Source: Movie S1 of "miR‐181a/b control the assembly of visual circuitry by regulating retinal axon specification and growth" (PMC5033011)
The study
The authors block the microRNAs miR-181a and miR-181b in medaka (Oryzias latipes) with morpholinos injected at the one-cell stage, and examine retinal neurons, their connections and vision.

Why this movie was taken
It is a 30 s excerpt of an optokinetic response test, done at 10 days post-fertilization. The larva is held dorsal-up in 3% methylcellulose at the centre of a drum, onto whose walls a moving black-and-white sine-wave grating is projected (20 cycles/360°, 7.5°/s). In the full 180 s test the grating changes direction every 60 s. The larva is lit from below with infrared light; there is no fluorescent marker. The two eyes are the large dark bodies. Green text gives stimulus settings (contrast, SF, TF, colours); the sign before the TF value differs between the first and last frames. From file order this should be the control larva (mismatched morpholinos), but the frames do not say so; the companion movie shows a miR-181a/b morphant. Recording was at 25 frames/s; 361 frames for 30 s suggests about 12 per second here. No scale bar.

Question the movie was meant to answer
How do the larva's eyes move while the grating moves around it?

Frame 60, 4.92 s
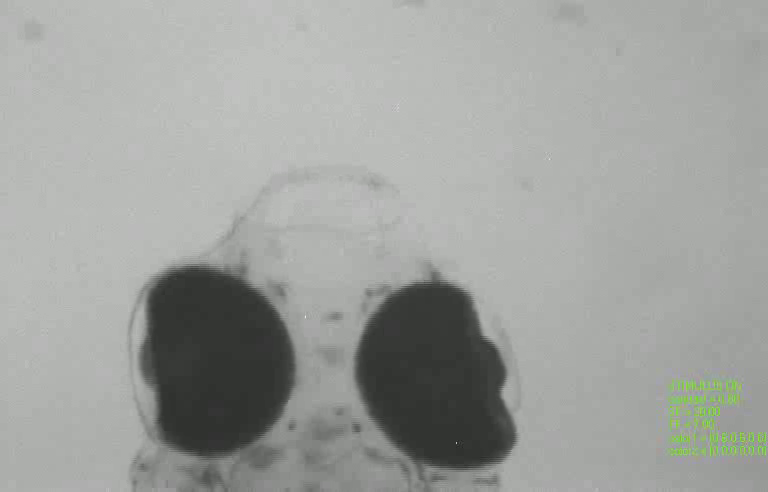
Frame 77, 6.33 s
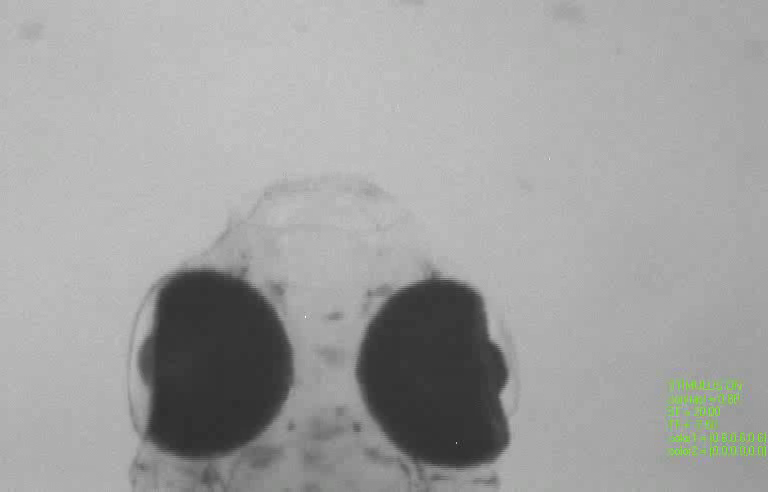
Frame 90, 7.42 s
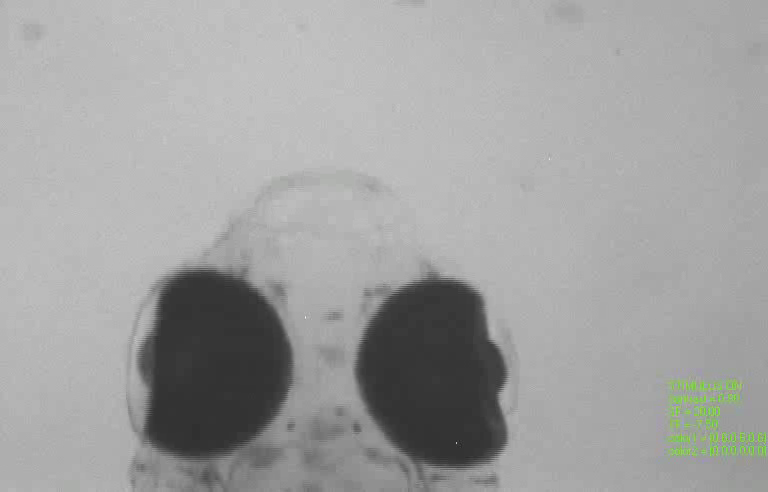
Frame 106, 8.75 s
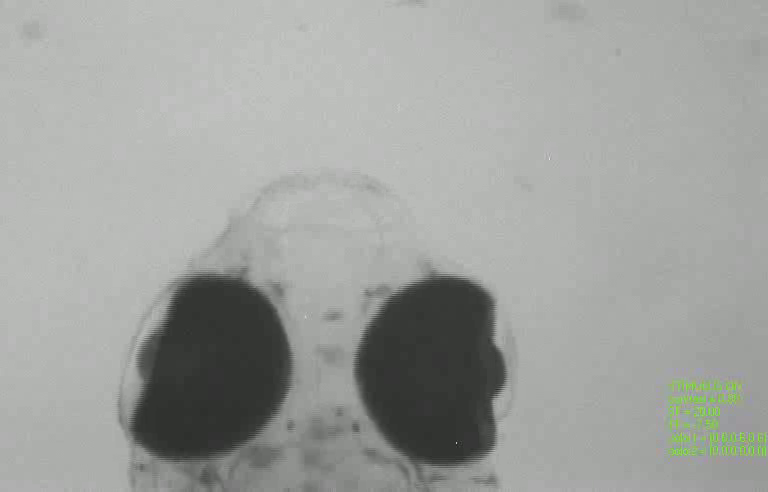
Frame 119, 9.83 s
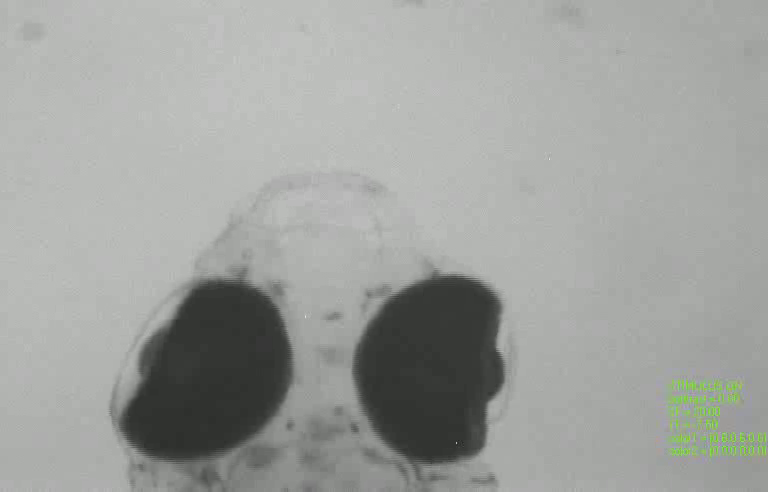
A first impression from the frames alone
Reversal acts as a natural test of the quick-phase trigger: a free-running timer does not fit, nor does a fixed pose threshold. Frames: no quick phase occurs between about 5.4 and 10.5 s, a gap of about 5 s, although resets before it came every 2.4-2.5 s. A free-running timer would have fired near 7.9 s. Counted from the turnaround near 6.8 s the wait is about 3.7 s, somewhat longer than the later 2.8-3.4 s. The first reversed reset also starts from a left-eye pose several degrees further noseward than the second one, so a strictly fixed threshold fails too. Inference: the trigger may be an integrator that restarts when the slow-phase direction changes, or one side's pre-saccadic ramp may begin only at reversal and start from zero, making the first reset late and large. The notes called timer and threshold equally good from the later cycles and did not use this interval.

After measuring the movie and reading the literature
Late first eye reset after the grating reverses
In the one control larva filmed, the eyes went 5 s without a reset when the stripes reversed, because they were carried across most of their range first, but one reversal cannot show what triggers the reset.

The decisive test cannot be run: it needs many reversals at random times, and the control movie has one. The companion movie, a morphant, does not repeat the overshoot. The trigger is therefore undetermined.

What is seen is a real pause. A control larva tracking a moving grating reset its eyes at 0.42, 3.00 and 5.33 s, then not until 10.42 s, then every 2.8-3.4 s. No reversed reset is hidden in the gap, the head is still and registration preserves the ordering of poses. The stimulus label flips at 6.33 s and the eyes turn at 6.75 s. From the turn, the first slow phase lasts 3.67 s, longer than 6 of 6 later ones (2.58-3.17 s).

A clock running from the previous reset fails, but that is a weak result, since reversal also demands a reset in the other direction. Fixed thresholds on the right eye or on the two-eye mean also fail: at the first reversed reset these are about 11 and 5 deg (moment scale) beyond the later averages. The left eye, the one the first reader cited, does not show this. Its first angle, -39.0 deg, lies inside the six later values, -36.1 to -41.0. It is beyond the next reset by 2.9 deg, and beyond a backward extrapolation of a slow drift by about 3 deg, which favours the reader.

I first took the left eye as the likely trigger. Further tests went against that. In the six later cycles a left-eye threshold predicts timing worse (rms 0.39 s) than a constant interval or a right-eye threshold (0.21 s each); left start angle does not predict duration; the left eye slows near its nasal end, which can make its angle look constant; and before reversal the nasal-moving eye is no more constant than its partner. No single rule tested fits both the first and the later cycles. Vergence also rises across the reversal (12-13, 25.6, then 35-38 deg), so the eyes' frame of reference is itself changing.

The broad, ordinary account is that the eyes had to cross their range before a reset was due, with noisy position-dependent timing. This is inference. A ramp restarting at reversal is possible but untested. In the morphant the gap is about 3.75 s, without overshoot. Fig. 3a already plots the control trace; at its second reversal, read by eye, a gap of about 5 s recurs, without overshoot. The paper's OKR passages do not analyse it, and the supplement has no OKR figure by its captions.

Zebrafish work already states that resets come when the eyes reach the periphery, and ramp-to-threshold neurons are known. What is left is one measured medaka reversal.

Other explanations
1. Integrator or one-sided pre-saccadic ramp restarting at reversal (first reader): about 20%. For: turn-to-reset 3.67 s exceeds 6/6 later slow phases, and right/mean pose overshoots. Against: a plain restarted timer misses by 0.76 s, twice its largest later error of 0.38 s, so a slower or lower-starting ramp must be added; Fig. 3a second reversal has turn-to-reset about 3.3 s against a cycle of about 3.2 s; no overshoot in S2. Untested: no neural recording, no randomised reversals.
2. Stochastic timing with one long draw: about 15%; cannot be excluded at n=1.
3. Fixed threshold on right-eye or two-eye mean position: rejected across the reversal (passed at 9.08 and 9.75 s, no reset until 10.42 s) unless the reference shifts with vergence or beating field; about 6%.
4. Timer free-running from the last reset: fails on this gap (5.08 s vs 2.3-3.4 s), a weak test because the quick-phase direction must also flip; about 2%.
5. Artefact: gap and right-eye overshoot survive the checks; about 2%.

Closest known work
Nearest: PMC8209155 (passages opened): in zebrafish OKR, resetting saccades occur when the eyes reach the periphery. Same position account; the reversal interval is not treated in what I read.
PMC8260785 (passages opened): direction-selective pre-saccadic neurons ramp to threshold in larval zebrafish, tied more to the upcoming than the previous saccade. Same idea as the reader's ramp; spontaneous saccades in the dark.
PMC4321407 (passages opened): VOR model in which a premotor rate threshold triggers fast phases and limits eye deviation.
PMC7618497 (passages opened): OKR fast phases recentre the eye.
PMC6910917 (passages opened): zebrafish OKN beating field deviates toward the stimulus direction and nasalward slow phases are faster; it cites Waddington & Harris 2013 on human quick-phase intervals, not opened.
Left as new: only the measured intervals and poses for one medaka reversal.

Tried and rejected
Left-eye threshold as THE trigger: my first reading, withdrawn after a check (fails in later cycles; nasal compression; no parallel before reversal). Nasal-moving eye as controller across movies: in S2 the left angle at seven detected resets is tighter than the right (SD 2.0 vs 5.8), but left moves only about 0.48 deg per deg of right there, so compression accounts for much of it. Hidden quick phase, head movement and segmentation level: none explains the gap. Searches gave no direct match.
Tests needed and not possible here: reversals at random times after a reset, several speeds, more control larvae, neural recording.

